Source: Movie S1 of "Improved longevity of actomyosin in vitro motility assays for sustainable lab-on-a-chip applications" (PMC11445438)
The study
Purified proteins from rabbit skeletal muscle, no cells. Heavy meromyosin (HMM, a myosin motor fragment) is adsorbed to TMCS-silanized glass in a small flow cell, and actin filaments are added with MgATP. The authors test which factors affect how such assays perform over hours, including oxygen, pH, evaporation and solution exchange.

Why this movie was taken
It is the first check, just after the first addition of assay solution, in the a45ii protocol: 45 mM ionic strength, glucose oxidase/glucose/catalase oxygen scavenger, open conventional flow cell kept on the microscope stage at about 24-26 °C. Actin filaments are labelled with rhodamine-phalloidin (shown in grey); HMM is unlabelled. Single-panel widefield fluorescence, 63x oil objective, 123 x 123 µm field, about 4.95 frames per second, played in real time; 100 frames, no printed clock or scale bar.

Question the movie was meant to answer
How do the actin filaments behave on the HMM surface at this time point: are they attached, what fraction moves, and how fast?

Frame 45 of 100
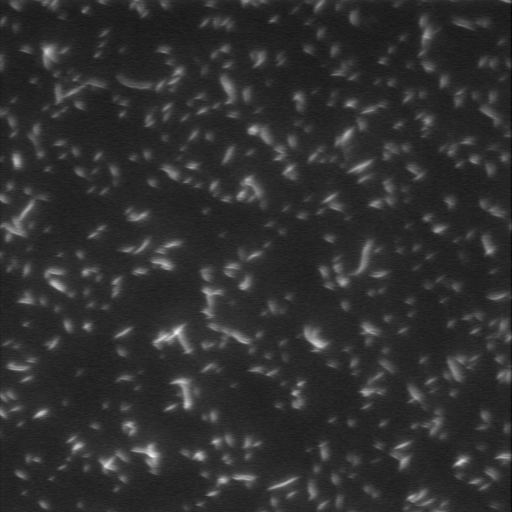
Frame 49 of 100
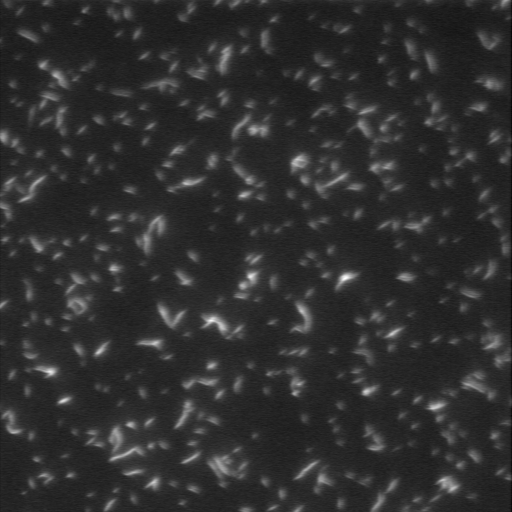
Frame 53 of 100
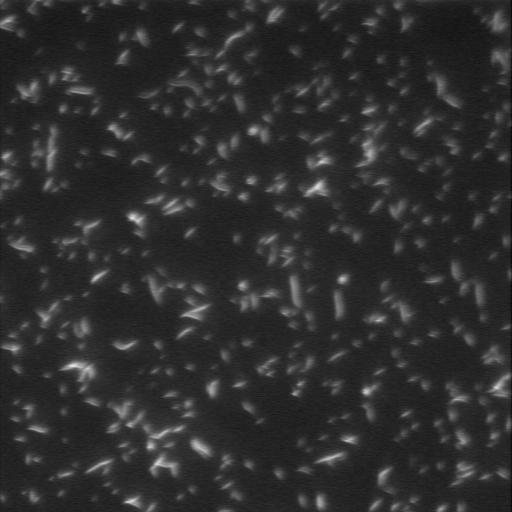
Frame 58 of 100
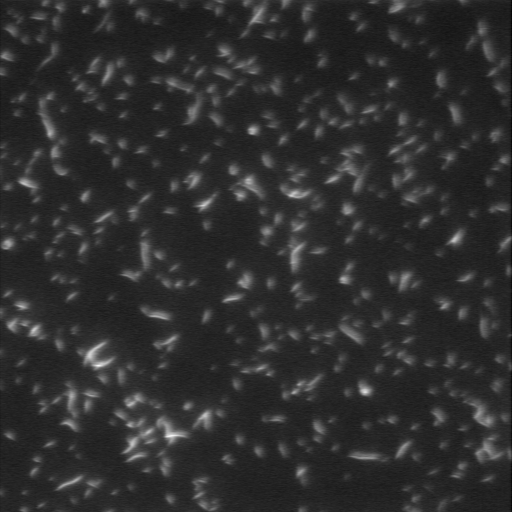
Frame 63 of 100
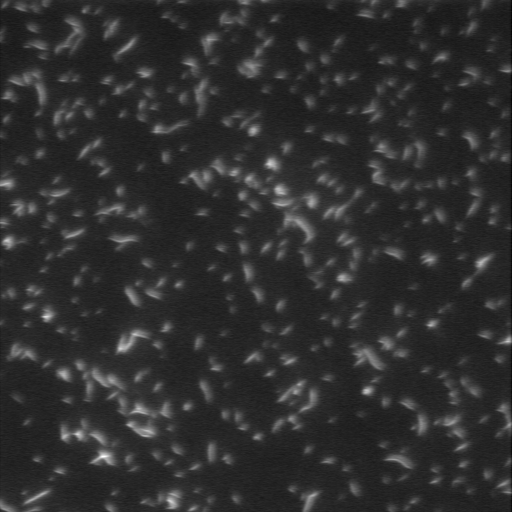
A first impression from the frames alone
Releases of pinned actin coincide with a passing filament. Seen: in all three releases the notes describe, a motile filament overlapped or crossed the fixed actin just before or as its site emptied. The third is partly hidden by crowding. Inference: the passing filament may compete for the heads holding the pinned piece, or pull on it, so that a contact speeds unpinning. Chance is the main alternative. The field is crowded and contacts are frequent, and filaments also crossed fixed spots without freeing them (right of centre in frames 37-45, right side in 49-53). If contact does help, moving filaments would partly clean the surface of stalled ones, and the moving fraction would depend on filament density.

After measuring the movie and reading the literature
Passing filaments barely, if at all, free stuck actin
Three stuck actin pieces did come loose while another filament was touching them, but stuck pieces here are touched about half of the time, and counts of up to 307 releases in three movies speak against a strong freeing effect while leaving a weak one undecided.

The two results first: a strong freeing effect of passing filaments is not supported, and a weak one cannot be told from chance with these movies.

Actin gliding on myosin sometimes stops where the surface holds it. The first reader saw three stuck pieces vanish as a moving filament crossed them. All three events are real: x166 at frames 41-48, x243 at 59-63, x344 at 70-75. The sites stay dark for many frames afterwards, so the pieces were not just hidden.

Yet these pieces had been in contact for 43-54% of their pinned time without leaving. Over the field, 83 fixed sites gave 51 releases against 349 contact bouts, and 16 sites outlasted 134 bouts. Coincidence is expected.

A naive contact score was strongly positive, but equally so with the film reversed: it read the piece's own departure. I then counted only added fluorescence. One frame before release, contact was present 29.1 times against 28.3 expected of 51; pooled with two other movies, 147.3 against 148.2 of 307. Shuffled strips scored by eye gave contact in 30 of 41 releases and 27 of 41 control moments; I knew the three named events, so that scoring was not fully blind.

Checking this null result weakened it. Simulations showed that my estimator reads low, about 0.85 when there is no effect. Against a calibrated null, 226 pooled releases show 1.21-1.32 times the expected odds of contact one frame before (p 0.07 and 0.046) and 1.40-1.58 two frames before (p 0.013 and 0.007). The reversed film shows none (0.85-1.01). The main movie alone, 39 releases, is inconclusive (0.97-1.81, p 0.05-0.52). A twofold effect acting at once would have given larger values in all 60 simulations. The calibration was designed after seeing the data, its p values are uncorrected over lags, and it assumes a constant release rate.

Density does not settle it: the sparsest movie releases at 0.0112 per frame, the main one at 0.0125, the one with most filaments at 0.0169, but the movies differ in age.

Seen: releases, contacts and their timing. Untested: that inactive heads hold the pieces (myosin is unlabelled), and any pull, competition or severing. The claim covers these three movies of one protocol.

The source paper reports average speed and motile fraction only, in the passages and figures examined. The nearest opened paper describes pausing and resuming on trace non-motile myosin. I found no paper on contact-driven release. A two-colour assay at several filament densities would decide.

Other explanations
1. Weak facilitation, about 1.2-1.6-fold: about 30%. For: the calibrated pooled excess, absent in the reversed film; earlier lag-2 contrast in the main movie 32 vs 23.1, z 2.7; sparse movie 6 px lag 1, OR 2.12 [1.05-3.71], 26 releases; bright pieces OR 1.2-1.7 with intervals including 1, n 21. Against: label-hidden scoring and uncalibrated intervals include none; many lags and thresholds; null model unverified.
2. Strong facilitation, twofold or more: about 7%. Against: calibrated lag 1. Lag 2 does not exclude it (P of a value this low under twofold 0.55-0.77).
3. Self-departure read as contact: explains the first naive score (z 3.9-4.8 forward, 4.0-5.8 reversed).
4. Piece only hidden, not released: rejected for the three sites, which fall to near background and stay so for many frames.
5. Severing or carrying off of the piece by the passer-by: not excluded for single events.

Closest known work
Nearest opened: PMC5524339 (by keyword): trace immobilized non-motile myosin makes actin pause and resume. Same: stop and restart on a motor surface. Differs: deliberate mutant motor; no role for contact in the passages read.
PMC6494787 (opened by keyword): dead heads lower the motile fraction; blocking actin or affinity purification raises it. Differs: shields dead heads, not release by contact.
PMC5489493 (opened by keyword): collisions align moving filaments. Differs: orientation, not unpinning.
PMC12056559 (abstract only): simulated pinned filaments.
Searches on release by collision or crossing found none. Left as new, if real: a weak rise in release after contact.

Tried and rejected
- Ring and occlusion-gap score: positive forward and reversed alike.
- Bright-core overlap, 4 vs 14 expected: misses the known events and is biased, discarded.
- Lag 0 net mass falls as the piece departs; not used.
- First calibrated null discarded releases during occlusion, so its p values (0.016-0.115) are not used; it also timed out after the main movie.
- Density: rate 0.0112 per frame [0.007-0.016] in the sparse movie (contact 0.24), 0.0125 in the main movie (0.57), 0.0169 [0.015-0.019] in MOESM1 (0.53). The movie with the most filaments does release fastest, which goes mildly against my reading, but age differs, its contact duty is not higher, and its site set may include slow pieces.
- Reversed-film excess in the sparse movie (OR 3.9, lag 3, about 20 events): contact after arrest; one of many comparisons.

